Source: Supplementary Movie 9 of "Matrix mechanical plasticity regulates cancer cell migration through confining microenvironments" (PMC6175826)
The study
The authors embed human breast adenocarcinoma cells (MDA-MB-231) in 3D hydrogels with different mechanical properties, film them live, track them, and test the effect of inhibitors, including protease inhibitors.

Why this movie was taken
It is one of a set of control films in collagen-1 gels (vehicle alone, or one of two protease inhibitors). Here the cells are in 4 mg/mL collagen-1, a gel without covalent cross-links, with 100 µM marimastat, a broad-spectrum protease inhibitor; the medium contains serum and EGF. Cells stably express RFP-LifeAct (red), which labels F-actin. Single panel: a 3D rendering of a confocal stack spanning 40 µm, 10x objective. White lines and small white squares are software overlays from cell centroid tracking, not biological structures; the grid and frame also belong to the software. One frame every 20 min; the printed clock runs from 0:00 to 18:40 (h:min). Scale bar 100 µm.

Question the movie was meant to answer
How much, if at all, do the cells move through collagen-1 when proteases are inhibited with marimastat?

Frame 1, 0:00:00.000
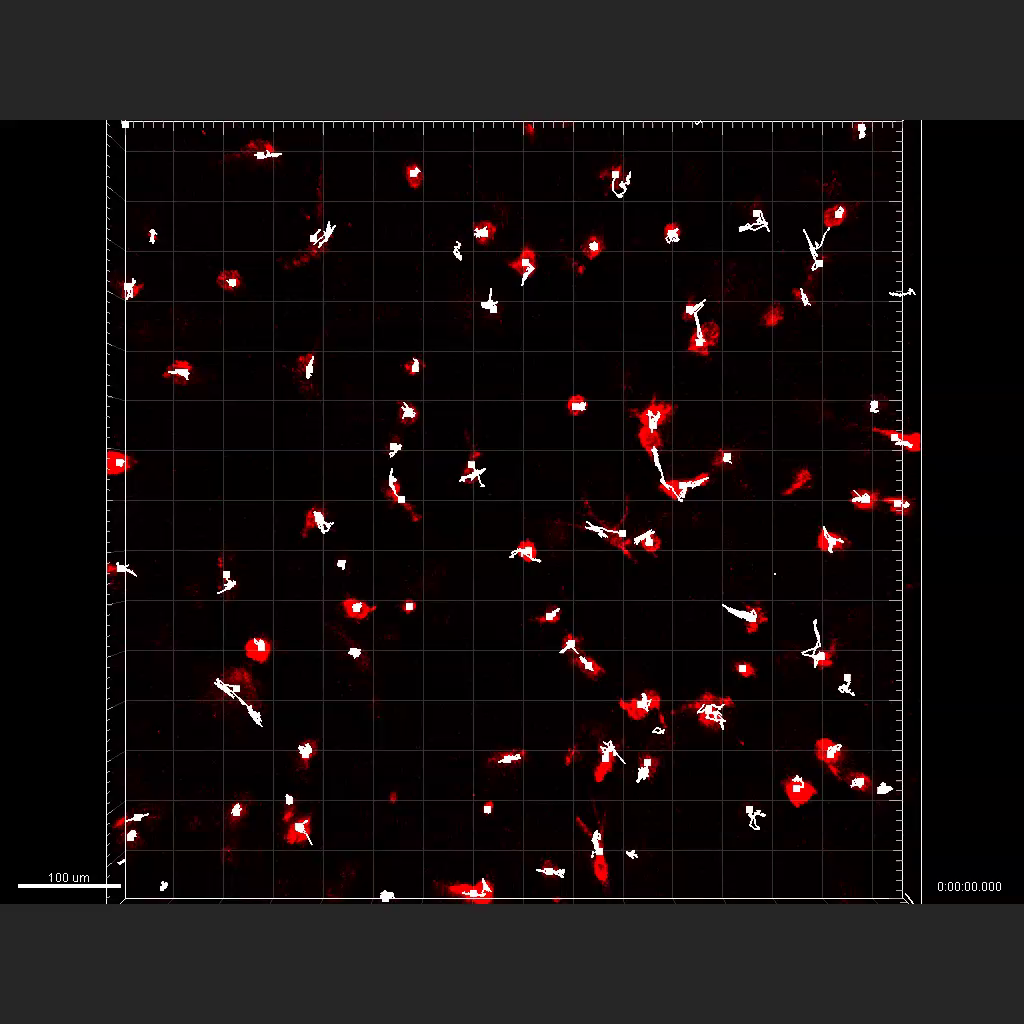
These breast cancer cells are embedded in a mesh of collagen fibrils, which they can grip through integrins, push into with actin-driven protrusions, and pull on with actomyosin. In other work, MDA-MB-231 cells typically move as single, elongated mesenchymal cells and use matrix metalloproteinases, notably membrane-bound MT1-MMP, to cut fibrils where pores are too narrow for the nucleus. Marimastat blocks the catalytic zinc of these enzymes, while serum and EGF keep the drive to protrude high. Because this collagen has no covalent cross-links, fibrils held by weak bonds may slide apart under force, so the experiment asks whether cells can still squeeze or push through without digestion.

At the start, the cells are mostly scattered singly and already differ in shape. LifeAct shows many compact, rounded bodies roughly 15–25 µm across, but also spindle-shaped cells and a few with long, forked, actin-containing processes, so blocking proteases has not prevented protrusion. Brightness varies between cells, probably with expression level and depth as much as with F-actin content.

One frame cannot show migration. The tracks are already drawn, probably for the whole film: most stay within about a cell length or two, while a few extend some 50 µm, predicting limited, uneven movement.

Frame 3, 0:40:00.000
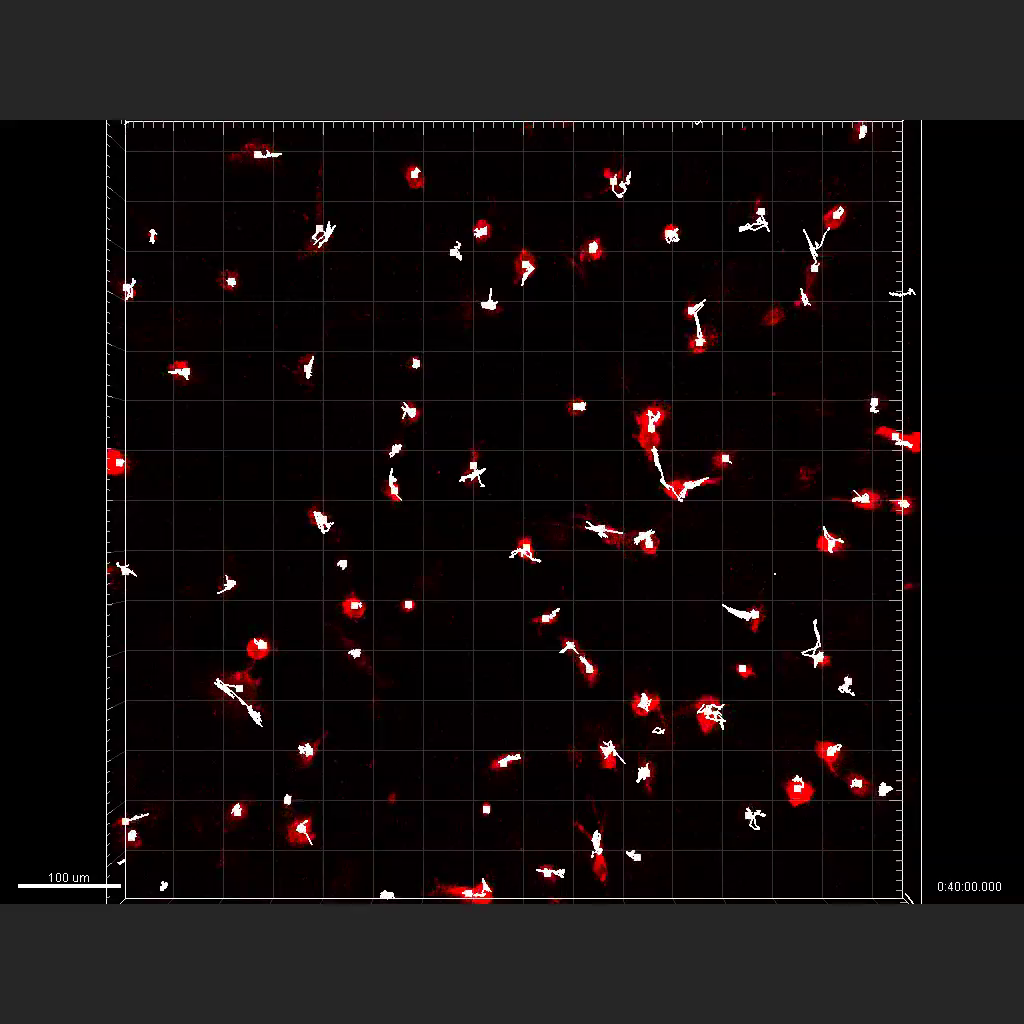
The cells reshape their actin-rich edges far more than they move through the gel. The forked cell near the centre loses its long upper processes within the first 20 min, and its centroid shifts about 20 µm toward its other end. Because its dim body still lies along much the same axis, this is probably redistribution within the cell as much as true travel. Among the brighter cells in the lower half, one loses its side lobe and rounds up, while its neighbour's ragged margin becomes more compact.

Such quick withdrawal would fit actomyosin pulling back protrusions whose grip on fibrils has failed, a step that needs no proteolysis. However, LifeAct signal falls in many cells at once, and one isolated elongated cell nearly fades out, so bleaching or a depth shift could hide thin processes and exaggerate the rounding.

Most rounded cells stay within a few micrometres of where they began. Forty minutes is too short to separate marimastat's effect from these cells' normal slow pace.

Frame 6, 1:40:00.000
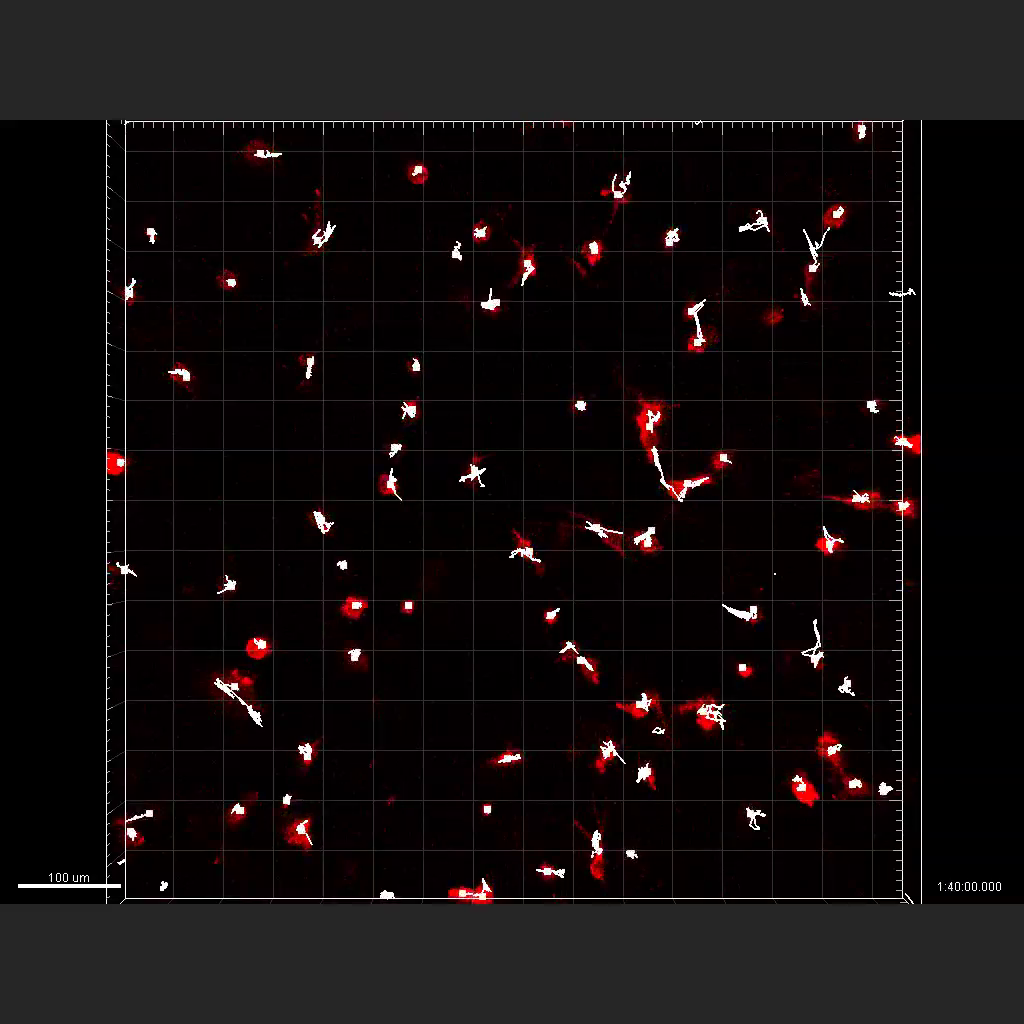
The cells keep building and withdrawing protrusions with MMPs inhibited, but their bodies hardly follow. A cell near the right edge sends out a tapering process that reaches about 35 µm by 1:40, while its centroid shifts only about 10 µm toward it, a step that the actin in the growing process could itself produce. In the lower half, the cell that had rounded up puts out a new lobe, and its neighbour thickens a process toward it. A rounded cell near the centre also becomes spindly, with processes at both ends. Rounding is therefore reversible, and this regrowth shows that the earlier shape changes were not merely fading signal.

Retraction continues too: another right-edge cell pulls in its lobe over about 40 min. Actin polymerization probably pushes these processes into existing pores, where weak or short-lived grip lets many collapse. The bulky cell body and nucleus may be what stays trapped, but neither nuclei nor fibrils are labelled, so low traction is equally possible. Several round cells remain both round and in place, so activity differs greatly between cells.

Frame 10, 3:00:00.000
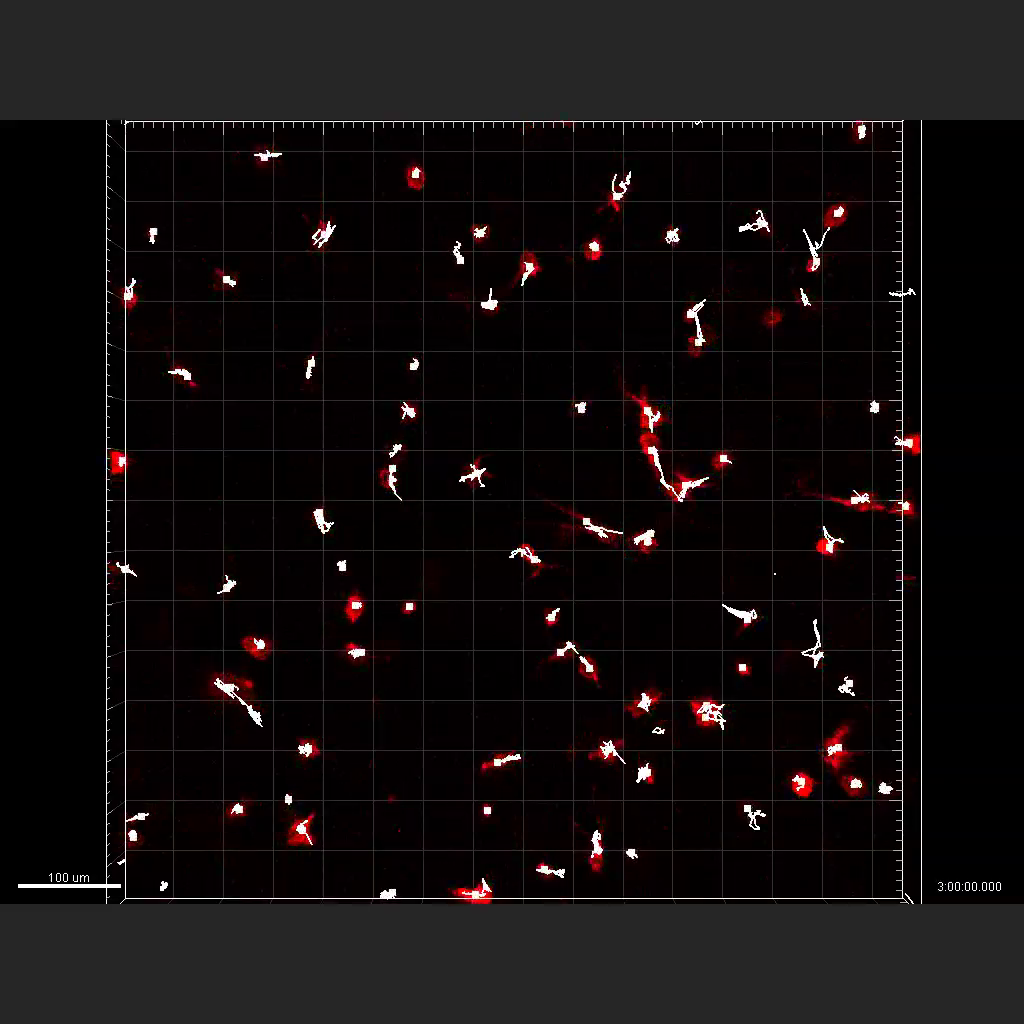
With MMPs inhibited, some cells can hold a protrusion and extend it for over an hour, yet the body still gains little ground. The right-edge cell lengthens its tapering process from about 35 to 60 µm while its centroid barely moves. Just below the centre, a spindle-shaped cell extends a thin process and loses LifeAct signal at its opposite end, and its centroid follows by about 10 µm. This resembles slow mesenchymal advance, with a stable front and a withdrawing rear, so digestion may not be needed for small steps through existing pores.

Most protrusions remain transient: the two facing cells in the lower half pull back their lobes, and a bright elongated cell near the lower right rounds up in place. Actomyosin tension probably wins where adhesions are weak.

The bright mass right of centre gains a second tracking marker at 2:40. Its two touching bodies were already set apart by a waist at 0:00, so the tracking has probably begun to separate two neighbouring cells as the contact between them thinned and dimmed, and nothing here indicates a division.

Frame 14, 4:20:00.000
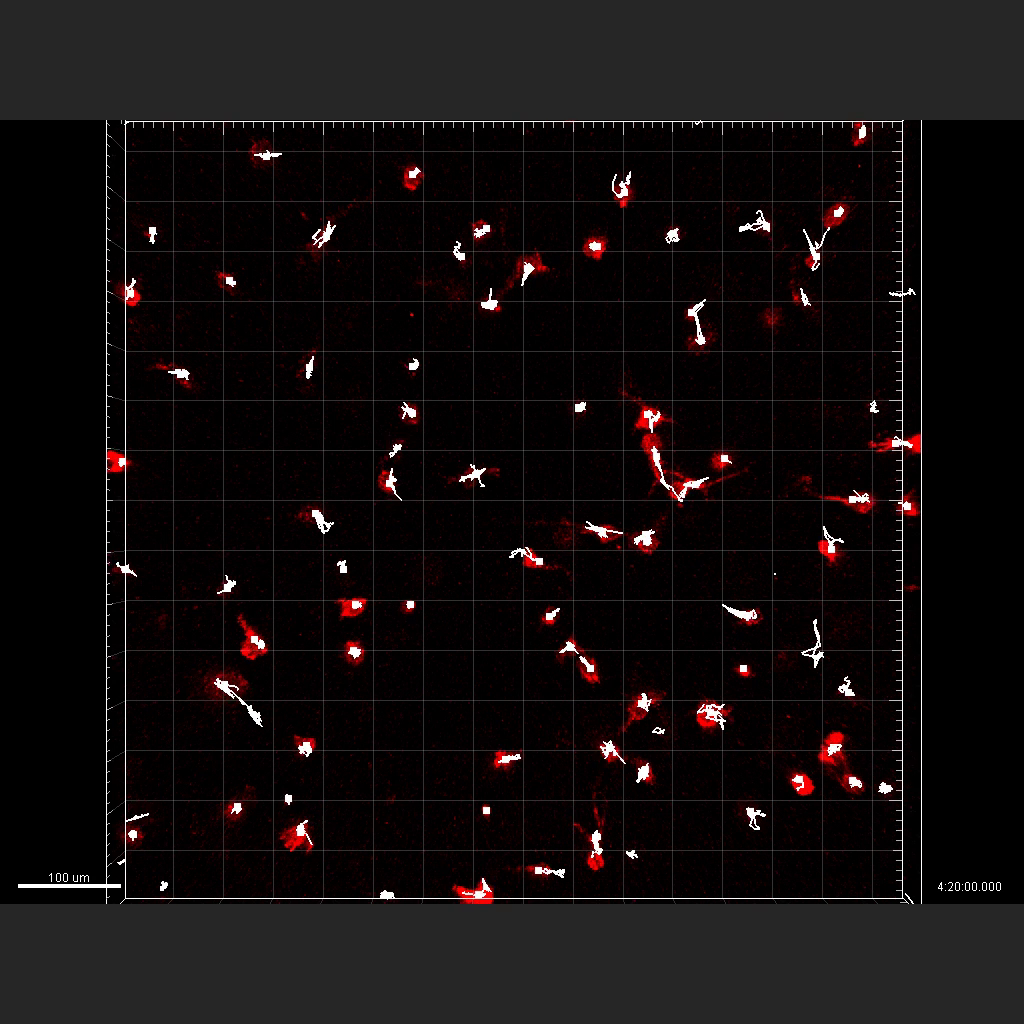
With MMPs inhibited, even sustained protrusion can fail to become lasting migration. The spindle-shaped cell just below centre loses its long leading process between 3:20 and 3:40, and by 4:20 its centroid is back by about 15 µm. The earlier "small step" therefore now looks more like redistribution along the cell axis than mesenchymal advance. The right-edge cell also shortens its long process, from about 60 to 40 µm, while its body stays put and becomes more compact. Both would fit adhesions slipping, or weakly bonded fibrils yielding, as actomyosin pulls, with the nucleus perhaps acting as an anchor.

The drive to protrude persists. A cell at lower left sends out a lobe by 4:20. A forked cell at lower right withdraws its side arm and rounds up, with thin strands appearing toward its neighbour. Near the bottom, a cell again shows the thin, forked processes that it already had at 0:00; because background speckle also rises abruptly from 4:00, brighter display rather than regrowth may have brought them back into view. Most bodies remain within about 10 µm of their 3:00 positions.

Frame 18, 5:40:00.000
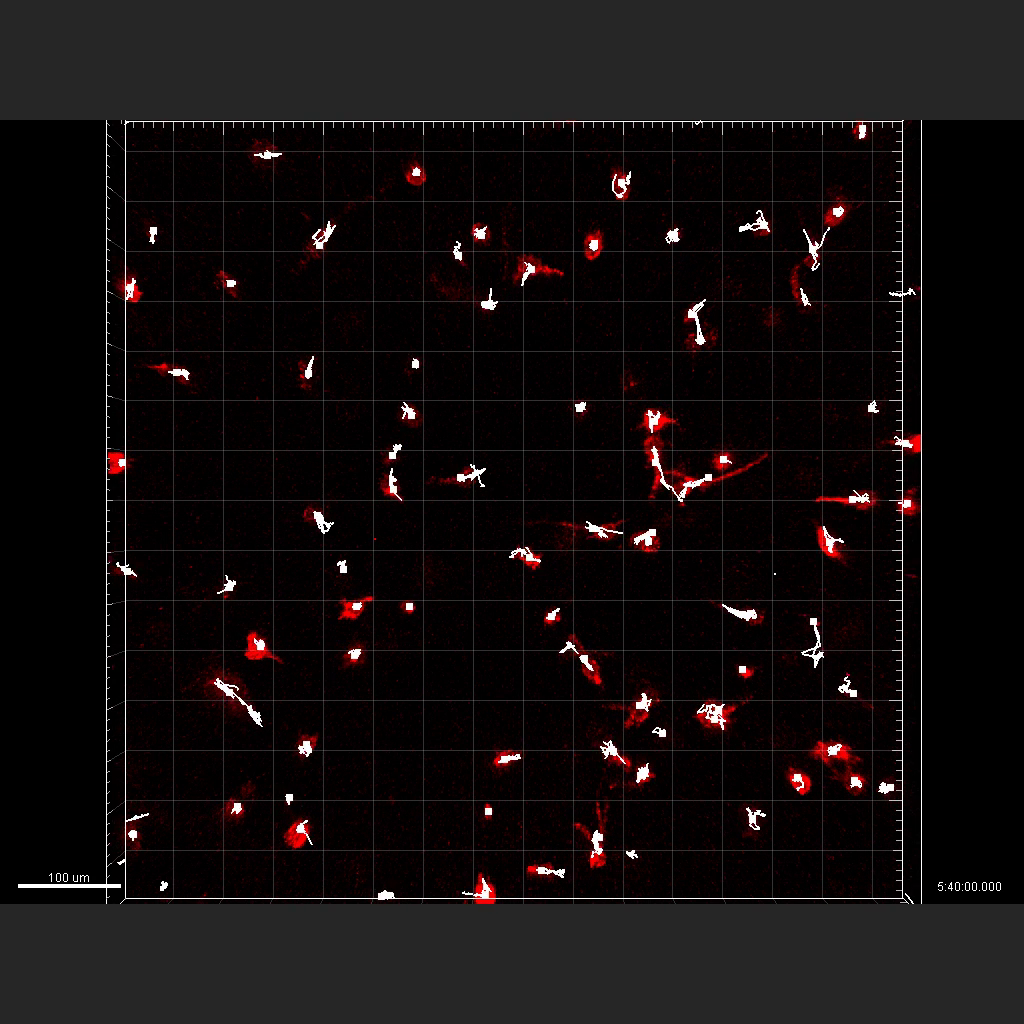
Without MMP activity, the cells can now keep protrusions for over an hour, but stable protrusion alone does not carry the body forward. In the V-shaped group right of centre, one cell's long process advances about 15–20 µm by 4:40 and then holds to 5:40, while its centroid shifts back and forth by about 12 µm. The right-edge cell likewise keeps a process of roughly 40 µm without moving. Such persistence suggests adhesion to fibrils, so failed grip cannot explain every stalled cell; a trapped nucleus or weak rear release now seems likelier in these.

Elsewhere the cells change direction: one at lower left replaces its upper lobe with a process on the opposite side, and a rounded right-hand cell elongates, its centroid shifting about 10 µm. Repeated changes of direction would make small steps cancel. One faint cell's marker moves about 30 µm after 5:00, but with almost no visible LifeAct, this is weak evidence for travel.

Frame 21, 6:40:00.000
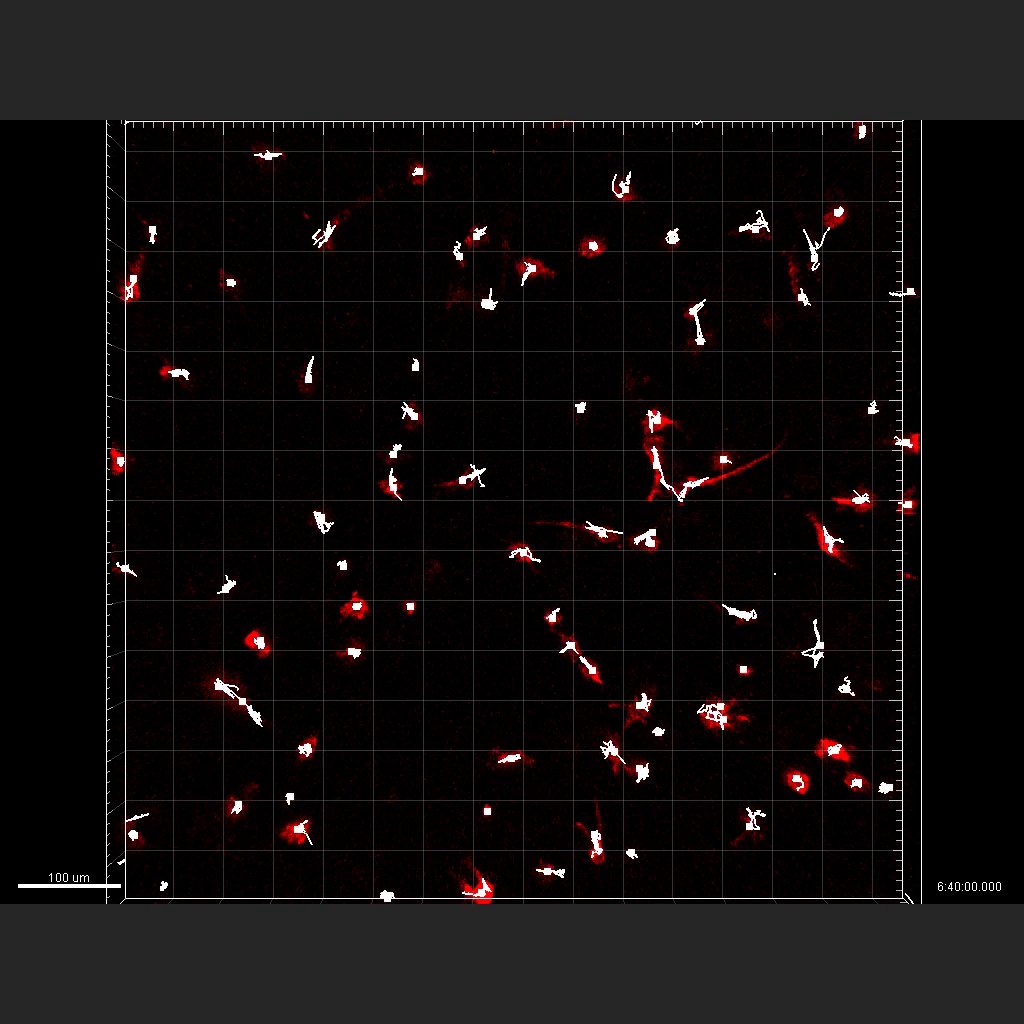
Without MMP activity, cell fronts can still extend through the collagen while the bodies lag, so protrusion and translocation remain uncoupled. In the V-shaped group, the long process resumes growth, its tip advancing about 25 µm by 6:40, yet the tracked centroid shifts back toward the bend. The process probably follows existing pores or aligned fibrils, where a thin, actin-filled extension fits but a nucleus may not; neither constraint is visible here. A compact right-hand cell likewise elongates to about 60 µm, tapering at both ends, with little centroid movement. Opposing traction at its two ends could hold it in place.

Retraction continues: the right-edge cell's persistent process shortens from about 40 to 25 µm, and the lower-left cell withdraws its new process and rounds up by 6:40, so its change of direction led nowhere. Meanwhile, a cell at the bottom edge spreads and sends out short processes, and one at the left edge extends upward, its centroid following by only about 10 µm. Protrusive drive therefore persists, but net displacement stays small.

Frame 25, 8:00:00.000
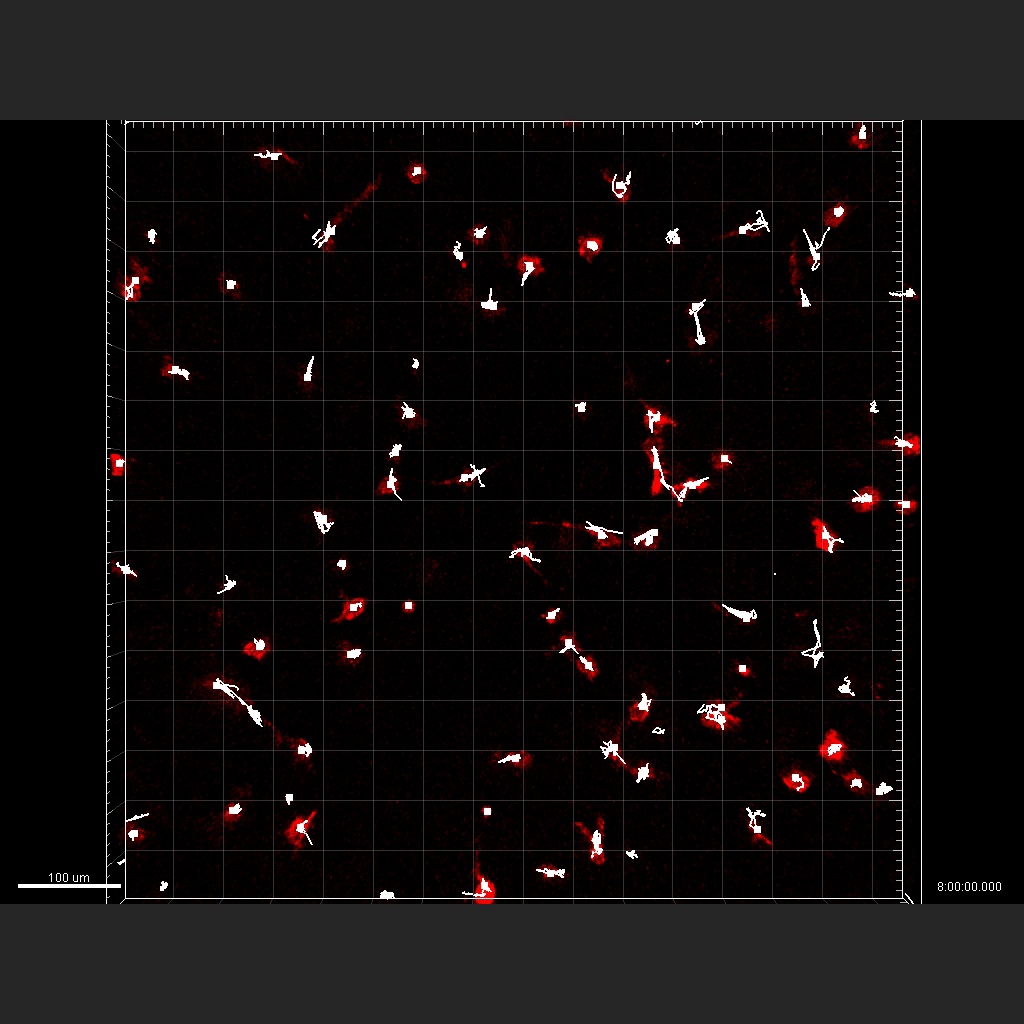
Without MMP activity, several of the longest-lived protrusions now collapse back to bodies that never advanced. In the V-shaped group, one cell holds its roughly 100 µm process until 7:00, then shortens it slightly as it thickens, loses about 50 µm more by 7:40, and keeps only a stub by 8:00, while its centroid hardly shifts. This slow start and rapid recoil, with LifeAct remaining bright along the shaft, would fit front adhesions or their fibrils giving way under actomyosin tension; thickening probably reflects cytoplasm and actin drawn back into a shorter volume. Persistent grip, inferred earlier, was therefore reversible, and the body proved the firmer anchor.

The right-edge cell loses its process by 7:20 and rounds up, its elongated neighbour below becomes compact by 8:00, and a cell near the bottom retracts a process that had reached about 60–70 µm at 7:00. Protrusive drive is not exhausted: a lower-right cell replaces its lower-left extension with one on the opposite side, moving its centroid only about 10 µm.

